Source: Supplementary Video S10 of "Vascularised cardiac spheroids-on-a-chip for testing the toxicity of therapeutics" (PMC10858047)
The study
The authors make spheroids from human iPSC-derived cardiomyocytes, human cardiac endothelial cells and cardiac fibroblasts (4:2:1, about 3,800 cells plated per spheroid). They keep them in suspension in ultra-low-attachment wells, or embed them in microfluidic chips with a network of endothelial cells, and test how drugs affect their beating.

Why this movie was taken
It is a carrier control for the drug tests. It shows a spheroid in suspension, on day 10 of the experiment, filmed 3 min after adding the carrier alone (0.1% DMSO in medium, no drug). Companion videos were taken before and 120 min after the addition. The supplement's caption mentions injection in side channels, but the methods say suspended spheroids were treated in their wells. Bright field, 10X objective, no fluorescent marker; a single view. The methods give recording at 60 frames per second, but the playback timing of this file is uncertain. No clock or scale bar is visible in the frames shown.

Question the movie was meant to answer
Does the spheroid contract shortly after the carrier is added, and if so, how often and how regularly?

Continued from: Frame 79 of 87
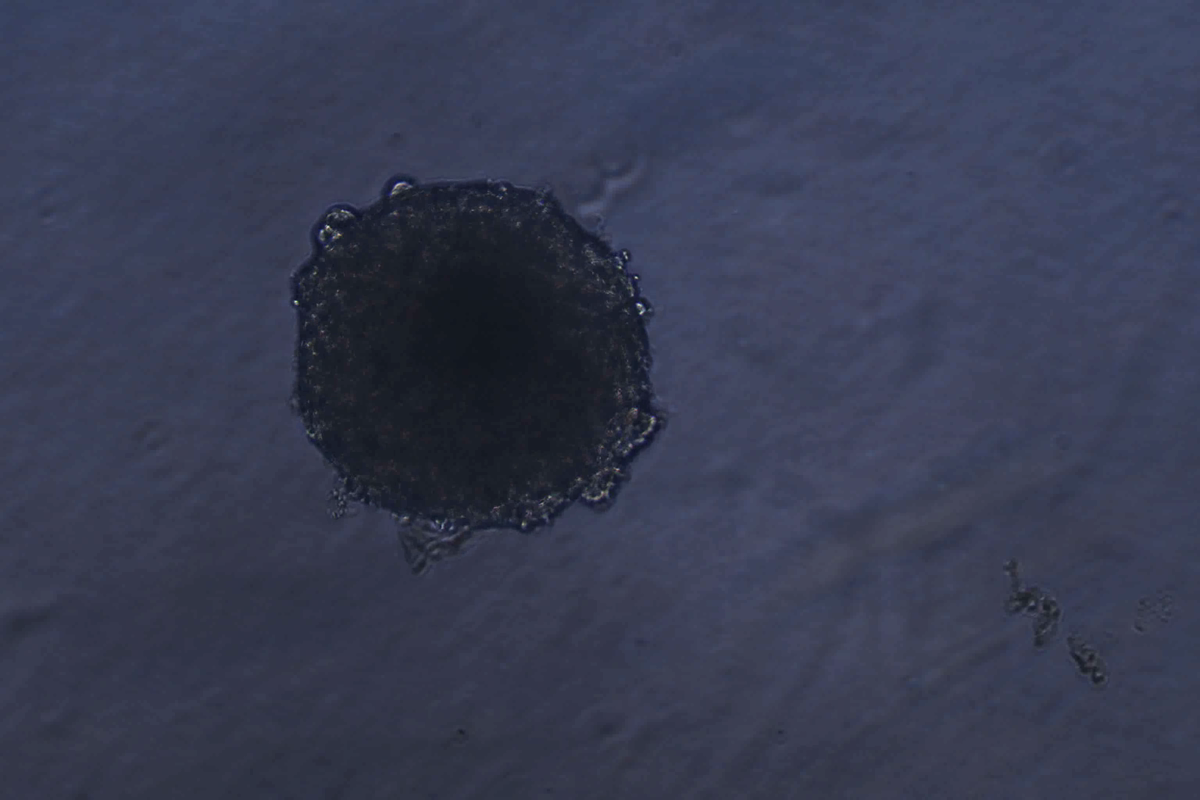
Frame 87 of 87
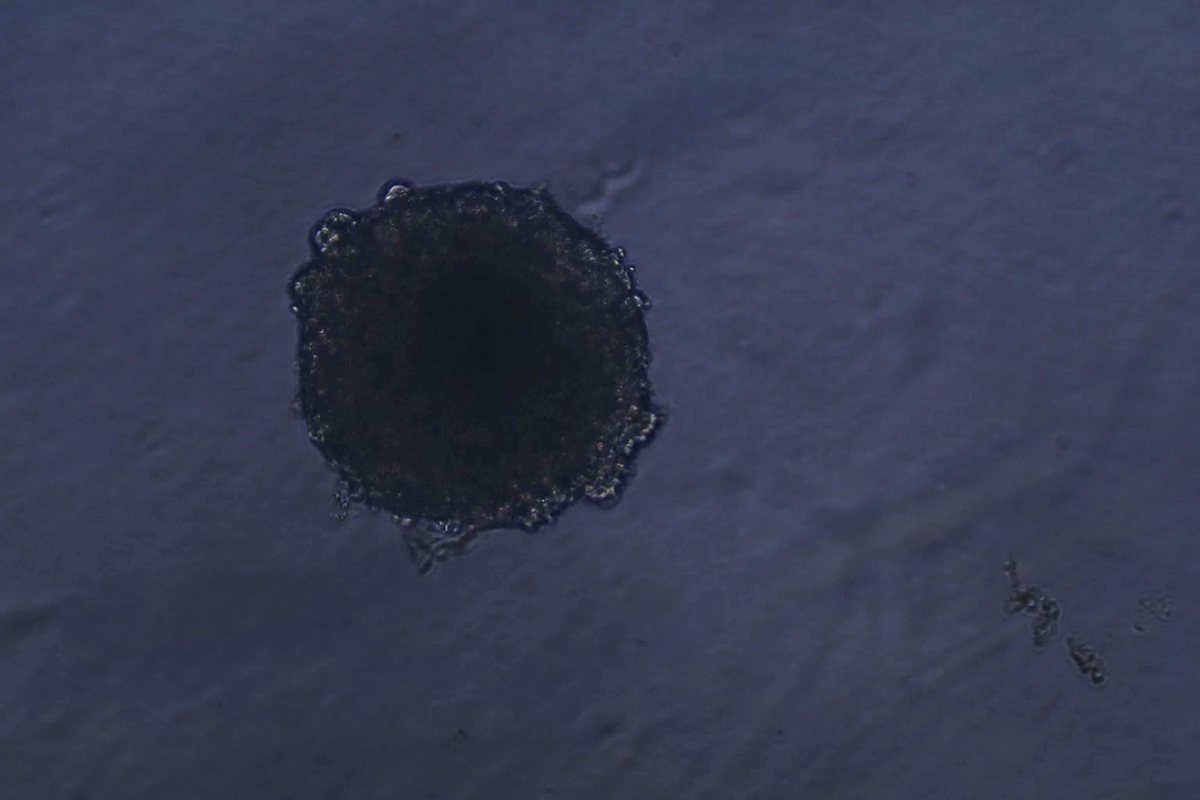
The spheroid rests to frame 86, turning slowly as before, and begins another contraction in the last frame. At frame 87 the body narrows by about 0.5% and gains a little height, the upper and right-hand rims are drawn in, and the marginal texture shifts toward its contracted pattern. These are the same signs that opened each earlier beat. The recording ends before this one can peak or release.

Over the clip, six beats run from onset to release, between the relaxation at the start and this last onset. Releases fall at about frames 4, 16, 28, 40, 53, 65 and 77, so beats recur every 12.2 frames on average, with intervals of 12 or 13. Within the timing blur from repeated frames, the rhythm is regular and its amplitude steady.

A rate per minute cannot be fixed. At 60 frames per second these intervals would mean nearly 300 beats per minute, far above the 0.33-1.26 Hz reported for spontaneously beating iPSC-cardiomyocyte spheroids (PMC12900431), so that timing probably does not apply to these frames. Contraction is clearly present 3 min after the carrier.

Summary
Cardiomyocytes, endothelial cells and fibroblasts form one compact, free-floating tissue that beats regularly while it slowly turns. In such tissues generally, spontaneous depolarisation raises calcium in the cardiomyocytes, sarcomeres shorten, gap junctions spread the impulse, and adhesions and matrix carry the force to non-contractile cells.

The recording opens with the spheroid contracted; it relaxes by frame 4. Six complete contractions follow, starting at about frames 12, 24, 36, 49, 61 and 73 and released at about frames 16, 28, 40, 53, 65 and 77; another begins in frame 87. Each narrows the body by about 0.8-0.9% and makes it slightly taller, with the upper and right-hand rims moving most, and the surface texture switches between a contracted and a resting pattern. After every beat the width returns almost exactly to its resting value. Contraction fills roughly a third of the cycle.

Independently, the spheroid turns about 14 degrees one way and shifts by about 5% of its diameter. The turn runs on at the same pace between beats. Marks in the background stay fixed, while the distant debris fragments creep by about 1% of the spheroid's diameter or less, not all in the same direction and without any rhythm, so the medium is probably moving gently.

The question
Yes: the spheroid contracts 3 min after the carrier. Beats recur every 12.2 frames on average, with release-to-release intervals of 12 or 13 frames, so the rhythm is regular within the one-frame timing blur caused by repeated frames. Amplitude is steady and no beat is missed or added. The rate per minute depends on the unknown frame timing: 12.2 frames would be about 74 beats per minute at 15 frames per second, 148 at 30 and 295 at 60. The last is implausible beside the 0.33-1.26 Hz reported for spontaneously beating iPSC-cardiomyocyte spheroids (PMC12900431).

The companion suspension videos also beat, about every 10 frames before the carrier and every 8 frames at 120 min. Their surroundings and surface features differ, so they cannot be shown to follow this same spheroid. The differences are therefore not evidence of a carrier effect, but the carrier did not abolish beating here.

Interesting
1. The beat is uneven: the body narrows but grows taller, and one side of the rim moves most. Contractile cells may be aligned or concentrated there, or the stiffness may vary. Confidence is high for the pattern and low for its cause. Image calcium, then stain the same spheroid for troponin T, vimentin and collagen.

2. The turn continues between contractions at an unchanged pace, which argues against beats ratcheting the tissue round. Residual flow is the likelier driver. Confidence is high for the turn and moderate for its cause. Track passive beads of similar size beside the spheroid, with and without blebbistatin.

3. Large rounded cells or blebs, rim clumps and hanging material stay attached through all the beats. They could reflect incomplete integration, dying cells, matrix or trapped debris. Confidence is high for attachment and low for identity. Stain for CD31, vimentin, cleaved caspase-3, collagen and DNA, with a viability dye.

